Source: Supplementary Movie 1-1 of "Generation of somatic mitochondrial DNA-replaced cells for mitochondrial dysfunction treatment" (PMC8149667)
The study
The authors work on replacing mitochondrial DNA (mtDNA) in cultured human fibroblasts. They first lower the cells' own mtDNA with a transiently expressed endonuclease targeted to mitochondria (such cells are called ρ(-)), then coincubate them with mitochondria isolated from another human cell line.

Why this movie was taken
It is part of the work on the fate of the protein components of the donor mitochondria. One host cell is filmed, a ρ(-) cell derived from normal human dermal fibroblasts. Green: the host cell's own mitochondria, marked with mitochondria-targeted EGFP. Red: exogenous mitochondria isolated from EPC100 cells (human uterine endometrial gland-derived mesenchymal line), marked with DsRed2. The paper describes super-resolution microscopy (Nikon N-SIM S). Single panel, 27 frames; no clock or scale bar is visible in the first and last frames, and the frame interval and scale are not stated.

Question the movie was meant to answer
How do the donor mitochondria behave over time in relation to the host cell's own mitochondria?

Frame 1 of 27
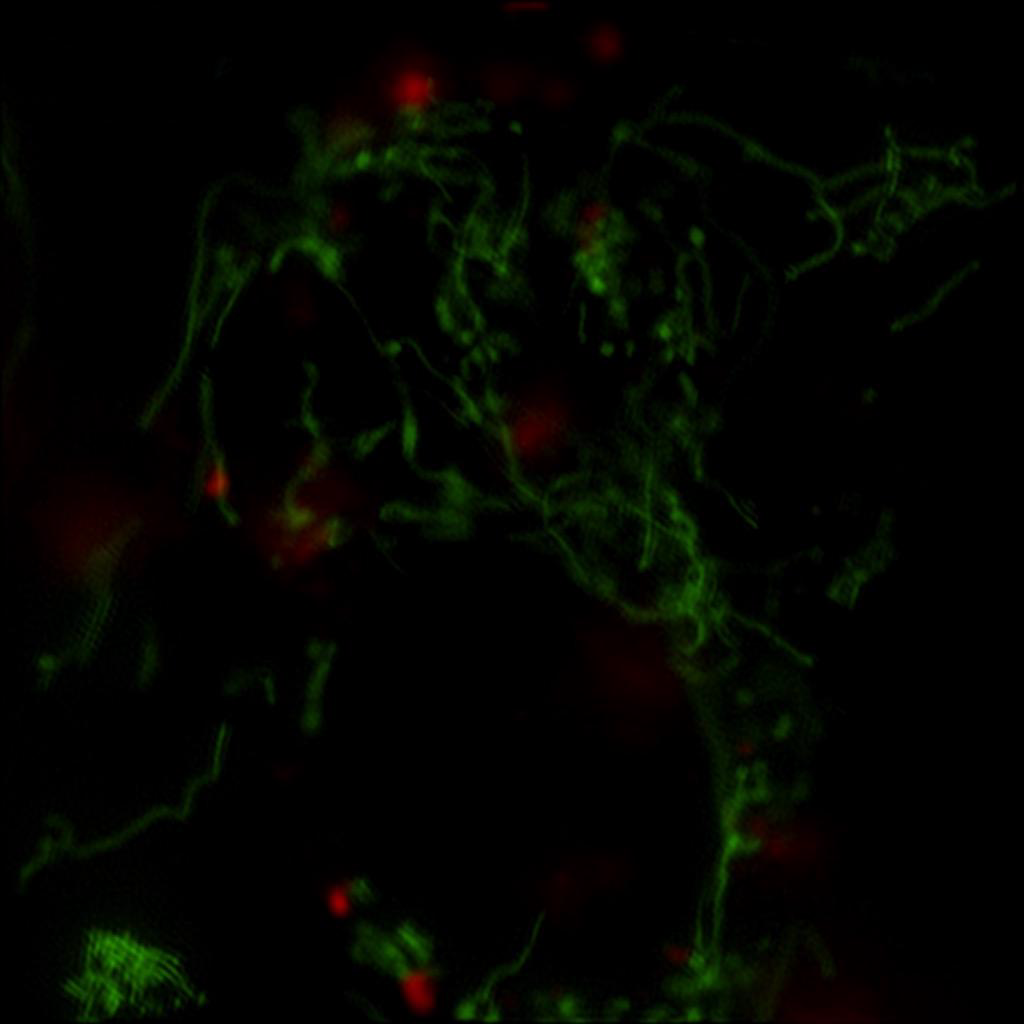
The host fibroblast keeps its own mitochondria as a dynamic network, here labelled by targeted EGFP. In fibroblasts generally, mitofusins and OPA1 join mitochondria, Drp1 divides them, and motors carry them along microtubules. Nuclear-encoded proteins can still enter when mtDNA is lowered, because ATP hydrolysis can sustain a membrane potential: through reversed ATP synthase (PMC10183817) where its mtDNA-encoded subunits remain, and probably through F1 plus ATP/ADP exchange where they are lost.

This ρ(-) cell still has long, branched EGFP tubules alongside short rods, swollen segments and round fragments, so mtDNA lowering has not collapsed the network. The tubules skirt a large empty area, probably the nucleus.

The donor mitochondria, carrying DsRed2, appear as scattered compact bodies rather than tubules. Several sit against host mitochondria, for example beside a forked tubule and next to EGFP clusters, and a blurred one at the upper EGFP cluster already overlaps host signal. Blurred donors probably lie above or below the focal plane, and some may still be outside the cell. No strong DsRed2 runs along a host tubule. Because EGFP tubules everywhere leave a faint trace in the DsRed2 display, dilute mixing would be missed.

In other cells, isolated mitochondria enter by macropinocytosis (PMC4190914), which would leave them inside a vesicle. The movie tests whether donors then touch, fuse with or stay apart from host mitochondria. DsRed relatives such as mRFP keep fluorescing in lysosomes (PMC3931630), so DsRed2 could also mark donor remnants there.

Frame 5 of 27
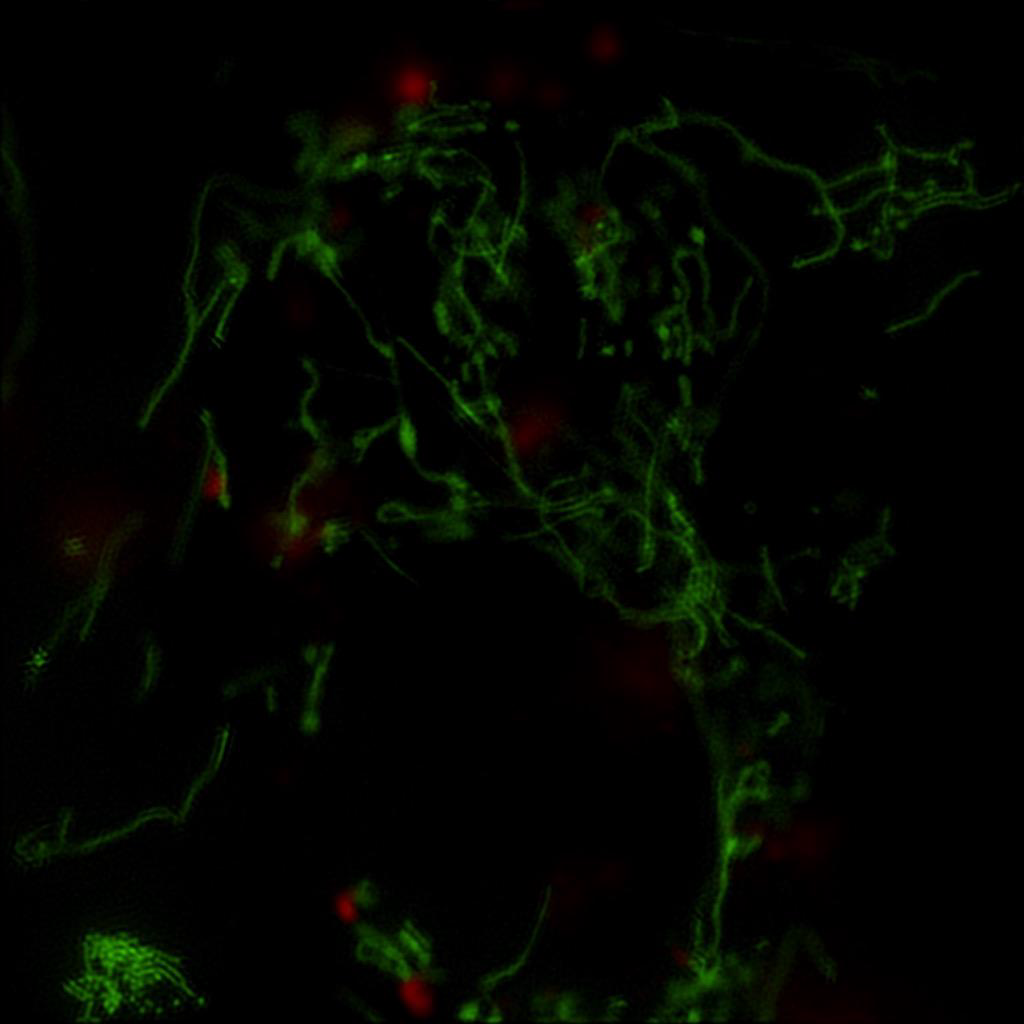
The host network keeps remodelling while the donor mitochondria hardly travel, which fits host mitochondria being pulled along microtubules and donors held in place, perhaps inside vesicles. A short EGFP tubule draws in at its far end and shifts past a compact DsRed2 body, which stays beside it. This persistent closeness suggests contact or tethering, although chance overlap in depth remains possible.

Elsewhere, a bent host tubule straightens, and a small wedge-shaped mitochondrion comes to adjoin a swollen segment of its neighbour. That could be docking or early fusion, but EGFP on both sides cannot show whether their matrices mix. Host tubules look finer and some resolve as hairpins, partly because focus or reconstruction has sharpened, so this is not good evidence of thinning.

The two bright donors beside an EGFP cluster shift only slightly. No DsRed2 extends into a host tubule, so there is still no visible matrix mixing with the host network.

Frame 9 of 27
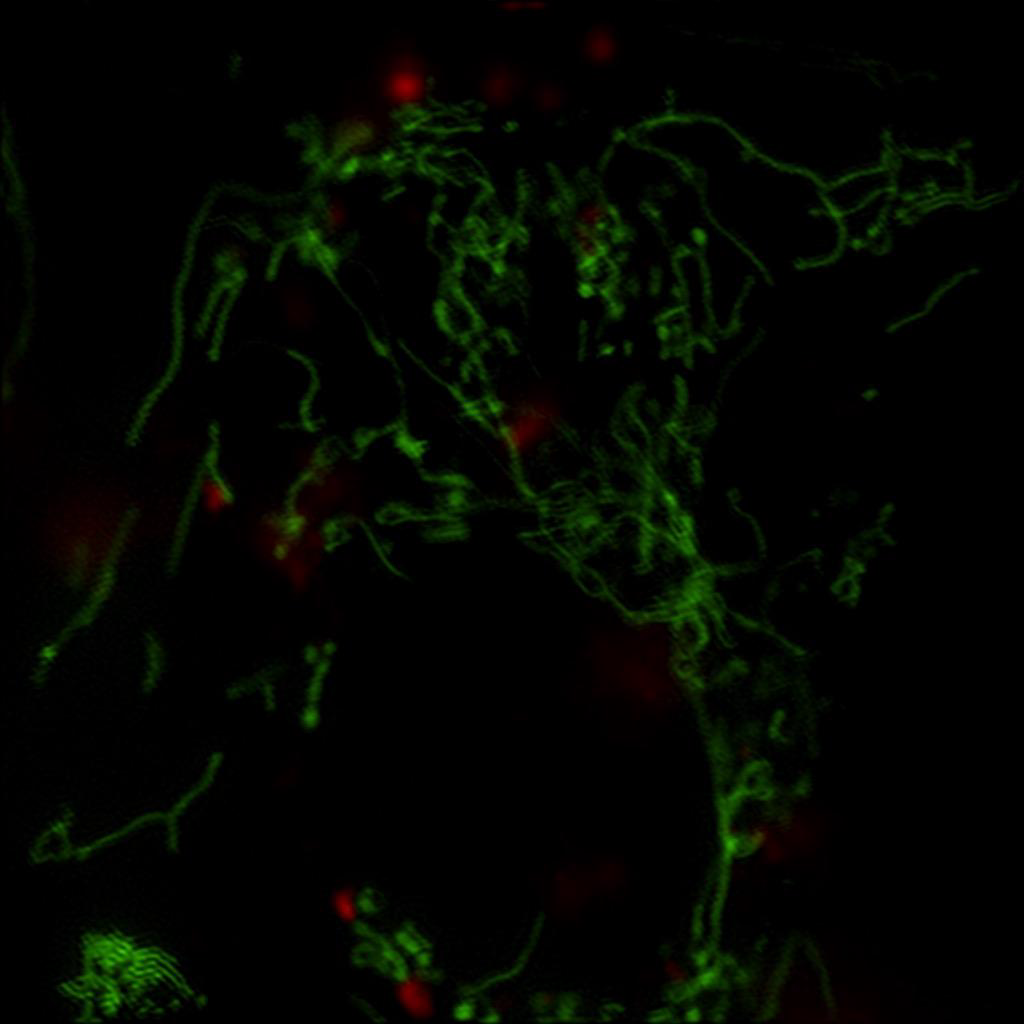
The host network is dividing and reshaping while donor mitochondria remain compact, and one donor now moves briefly with its host partner. The forked EGFP tubule and the DsRed2 body in its fork shift a similar short way together, which fits tethering or shared confinement. Since this tubule had just slid past the nearly still donor, any link is loose or intermittent, and none of this shows fusion.

Next to a blurred donor group, a continuous host tubule parts into two pieces and the gap persists, as Drp1-driven fission would produce. A long, thin tubule also develops a gap, but part of it may have left focus. Elsewhere, a hairpin mitochondrion separates from a tubule it seemed to branch from; it may only have been crossing it. Another tubule draws back at one end and grows a side branch, probably pulled out by a motor.

The wedge-shaped mitochondrion shortens into an irregular junction with its neighbour, still compatible with fusion. A donor abuts a central tubule, but no DsRed2 spreads along it.

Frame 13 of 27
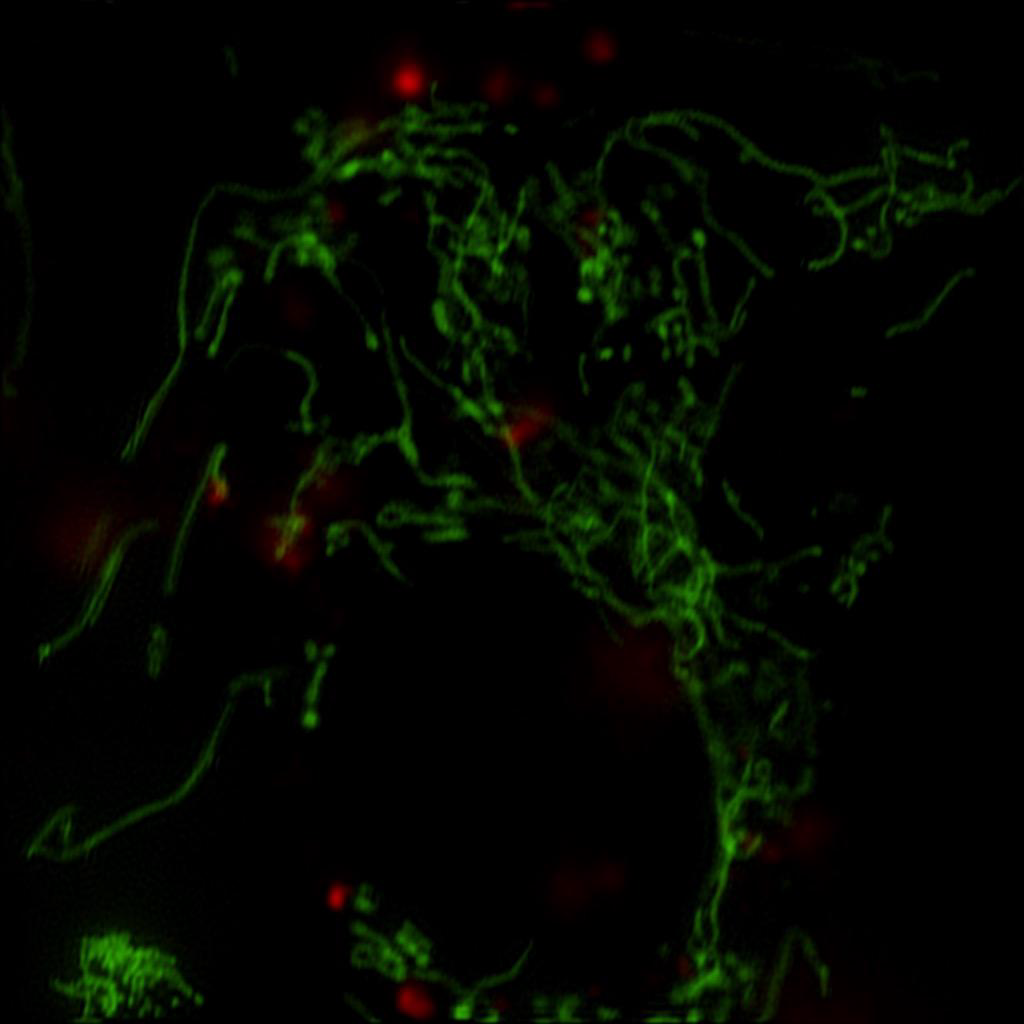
The host network is extending toward new contacts while donors stay compact. Near the cell's outer region, a branched EGFP tubule loses its side branch and straightens, then lengthens rapidly in the last frame to reach a small separate mitochondrion. Motor-driven elongation would bring the tip there, but the EGFP dims where the two meet, so this is tip-to-end contact rather than clear fusion. The wedge-shaped junction has smoothed into its neighbour, which makes fusion there more likely, although shared EGFP cannot prove it.

Beside the central network, a thin tubule draws away, with a swollen tip, from the tubule it had seemed continuous with, which is either fission or two overlapping tubules separating.

At the tethered pair, the host's short branch shortens against the donor, and EGFP and DsRed2 overlap from the start of the interval, most at frame 12, when host signal covers about two thirds of the donor, and less by frame 13. This is the closest association so far at this pair, but DsRed2 does not run along the attached tubule, so wrapping, close apposition or a local host fragment remain as likely as fusion. One donor shifts slightly away from its EGFP cluster, so not every contact lasts.

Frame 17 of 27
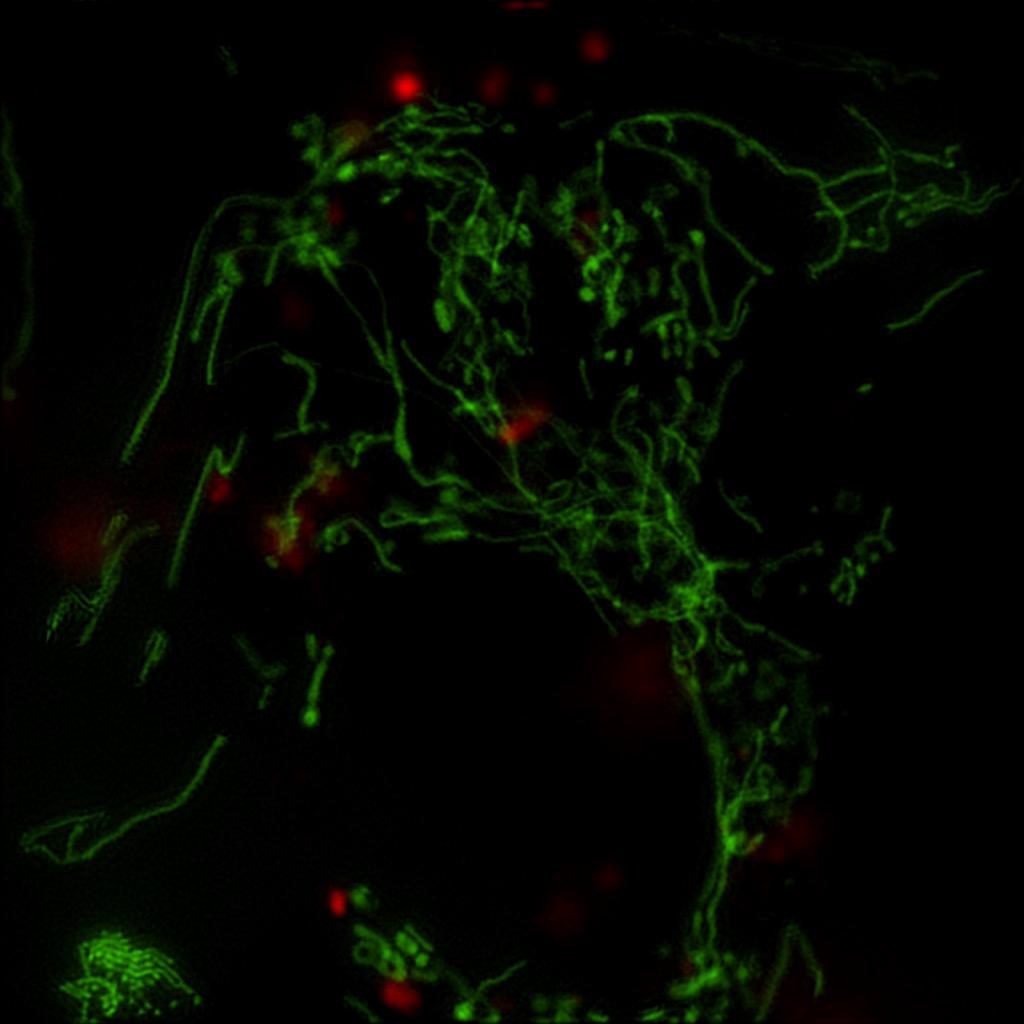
The host network keeps making and breaking contacts, while the closest donor contact now looks like apposition rather than matrix mixing. At the tethered pair, the short host branch turns back and grows away from the DsRed2 body from the first frame of the interval, and the EGFP–DsRed2 overlap falls steadily until none is left by frame 17. This weakens the fusion reading from frame 13, though the donor stays beside the fork, so tethering or confinement remains plausible.

In the central network, the thin host tubule with the swollen tip returns early on to the long tubule it had drawn away from. The two form a Y-junction that holds to the end of the interval, as expected for motor-driven extension and tip-to-side docking or fusion, which shared EGFP cannot tell apart. Near the cell's outer region, the long tubule that had just reached a small mitochondrion withdraws: a clear gap opens by frame 14 and widens, while the small partner reshapes. That meeting was therefore brief, either docking without fusion or fusion quickly followed by fission, a paired sequence known in other cells (PMC3359327).

The central donor remains compact against its host tubule. A large donor shifts toward ring-shaped host mitochondria and touches their edge without visibly sharing DsRed2. Contacts change, but the labels mostly stay apart.

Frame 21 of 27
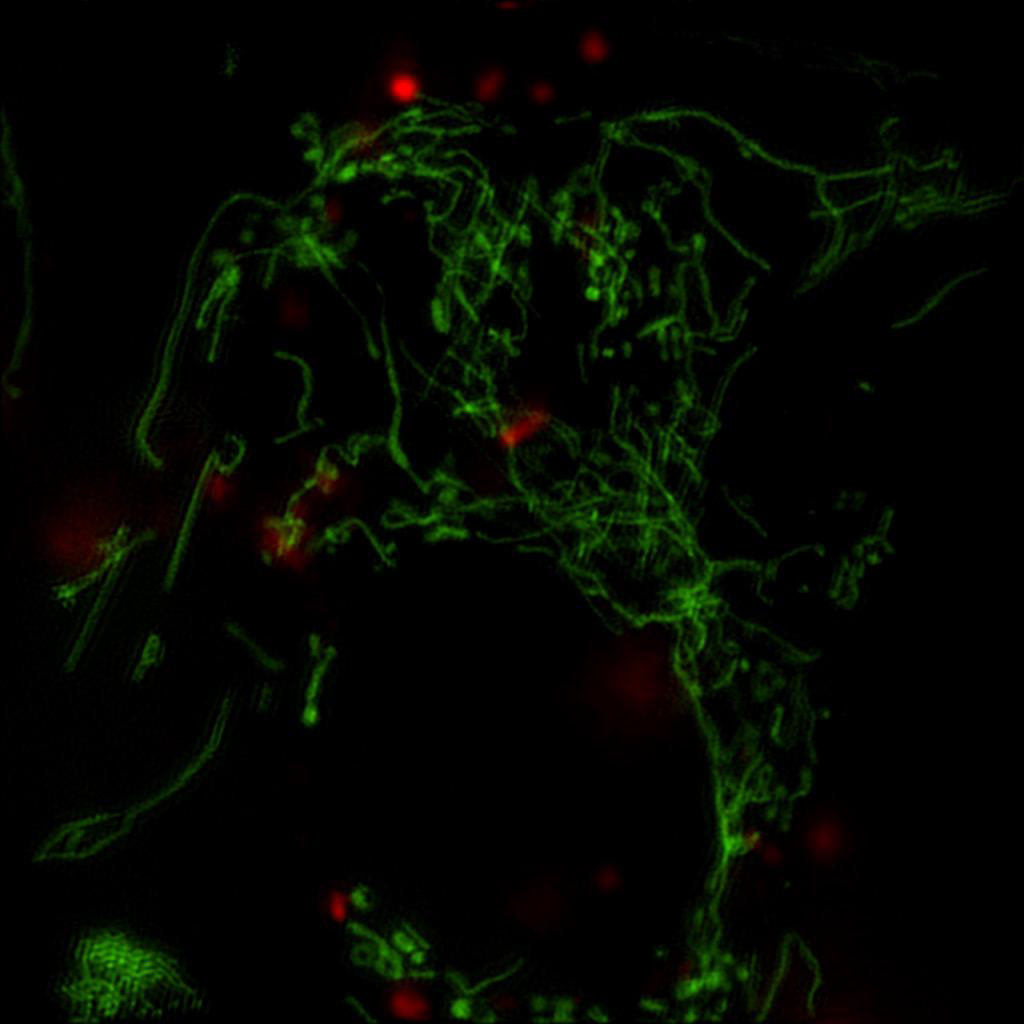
The host network is now loosening contacts and bending, while most donors still keep their DsRed2 to themselves. The Y-junction in the central network comes apart by mid-interval: the thin tubule's swollen tip pulls back from the long tubule and stays separate, so docking or brief "kiss-and-run" fusion fits better than stable fusion.

At the tethered pair, the host's short branch curls into a hook early and keeps that shape, with the DsRed2 body beneath it and almost no overlap. This again favours apposition. A nearby long host tubule also bends its far end into a hook late on, perhaps because a motor or the microtubule under it redirects the tip.

In the donor group beside the tubule that parted earlier, one DsRed2 body sharpens against the end of a host tubule and partly coincides with small EGFP swellings. Better focus accounts for at least some of this, so wrapping, contact and fusion remain open. The large donor moves back from the ring-shaped mitochondria, and a blurred donor beside the host's long tubule bundle drifts away gradually, so some donors are mobile, whereas the central donor stays compact at its contact. The fine parallel lines now crossing the network are probably reconstruction artefacts, not new branches.

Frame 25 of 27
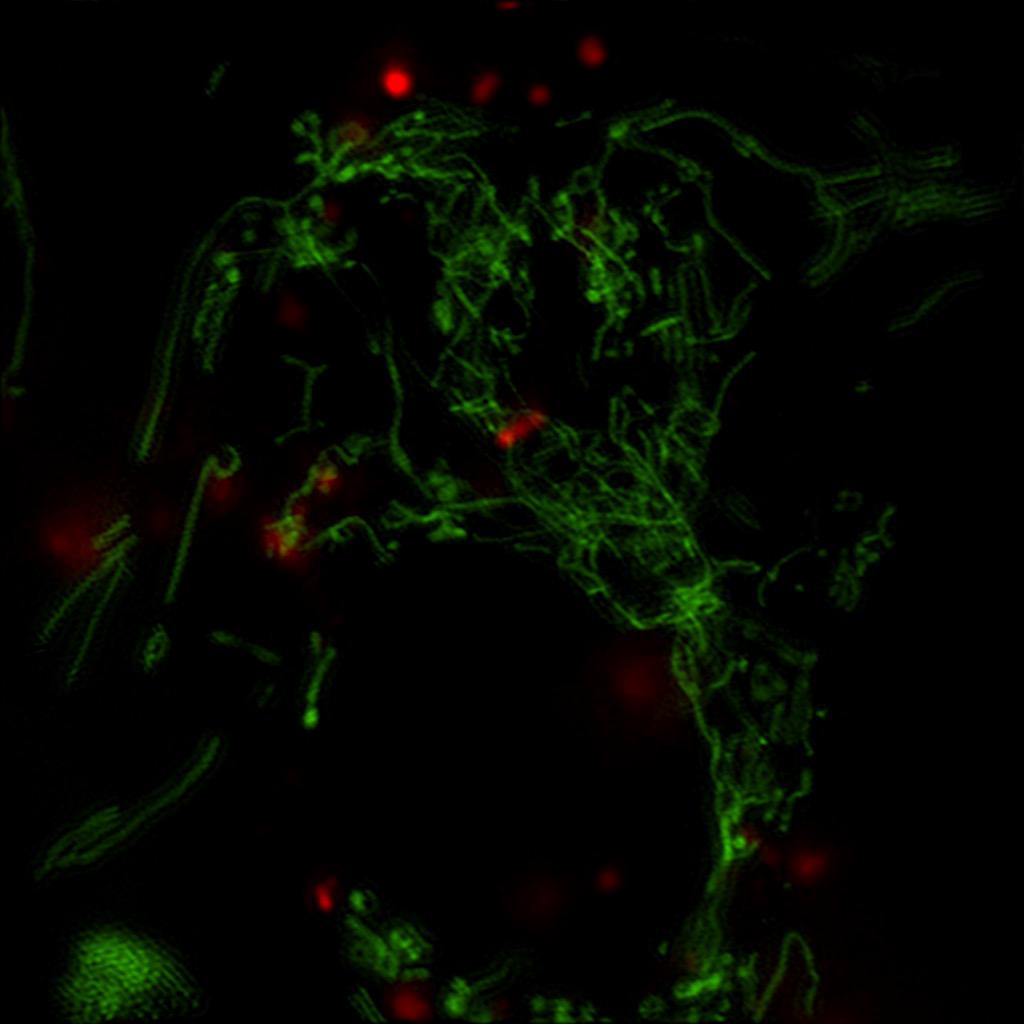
The host network keeps bending and sprouting while most donors stay compact, and two donor bodies now come into clearer view against host signal. Beside the upper EGFP cluster, a DsRed2 body that has overlapped host signal since the start resolves into a rounded outline, with EGFP around it. The shared area does not grow, so sharper focus explains the change better than new mixing; a host mitochondrion curled around it, a body containing both markers, or overlap in depth all fit. In the donor group beside the parted tubule, a second DsRed2 body condenses to a bright spot that partly coincides with swellings at a host tubule's end. The tubule leading away from it carries no comparable DsRed2, so fusion is not shown there either.

A short, isolated host tubule slowly forms a fork at its upper end, probably as a motor pulls out a new tip. The nearby long tubule loses its hooked end by mid-interval and stays straight, so that bend was temporary.

At the tethered pair, the curled host branch and the DsRed2 body remain neighbours in projection, but the donor blurs and dims as it leaves the focal plane, so they may now sit at different depths. Elsewhere, a small donor edges away from a ring-shaped host mitochondrion, and the central donor barely moves, sharpening into a rod. Contacts therefore differ in how long they last, without clear DsRed2 transfer.

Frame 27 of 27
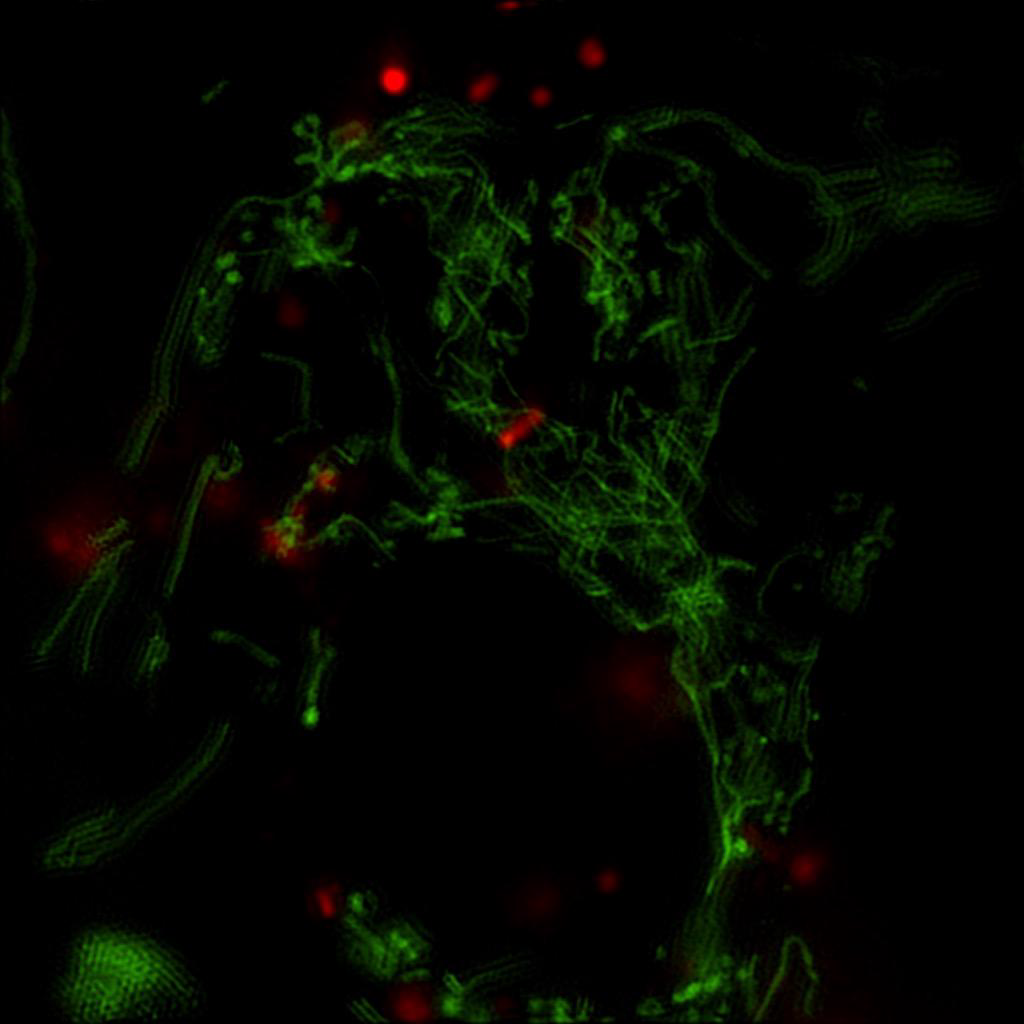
The host network goes on choosing between growing tips while the donors largely hold their places, so the movie ends with the two populations in contact but not clearly mixed. The isolated host tubule that had forked loses one arm while the other lengthens, leaving a single bent tubule; probably a motor kept pulling one tip along a microtubule while the other drew back. Below the host's long tubule bundle, a ring-shaped mitochondrion briefly seems to trail a thin thread toward the bundle, then loses its open ring and looks drawn out. It may have opened or tilted, and softer reconstruction leaves this uncertain.

The tethered pair stays side by side in projection, but its donor is now well out of focus, so contact cannot be confirmed. The central donor, now in focus, is a rod with one end against host tubules. At the upper EGFP cluster and at the host tubule end in the donor group, both labels still overlap without strong DsRed2 reaching neighbouring tubules, so wrapping, a shared compartment or overlap in depth all remain possible. Apposition fits this cell best, although transfer too dilute to detect, or fusion at later times, cannot be excluded.

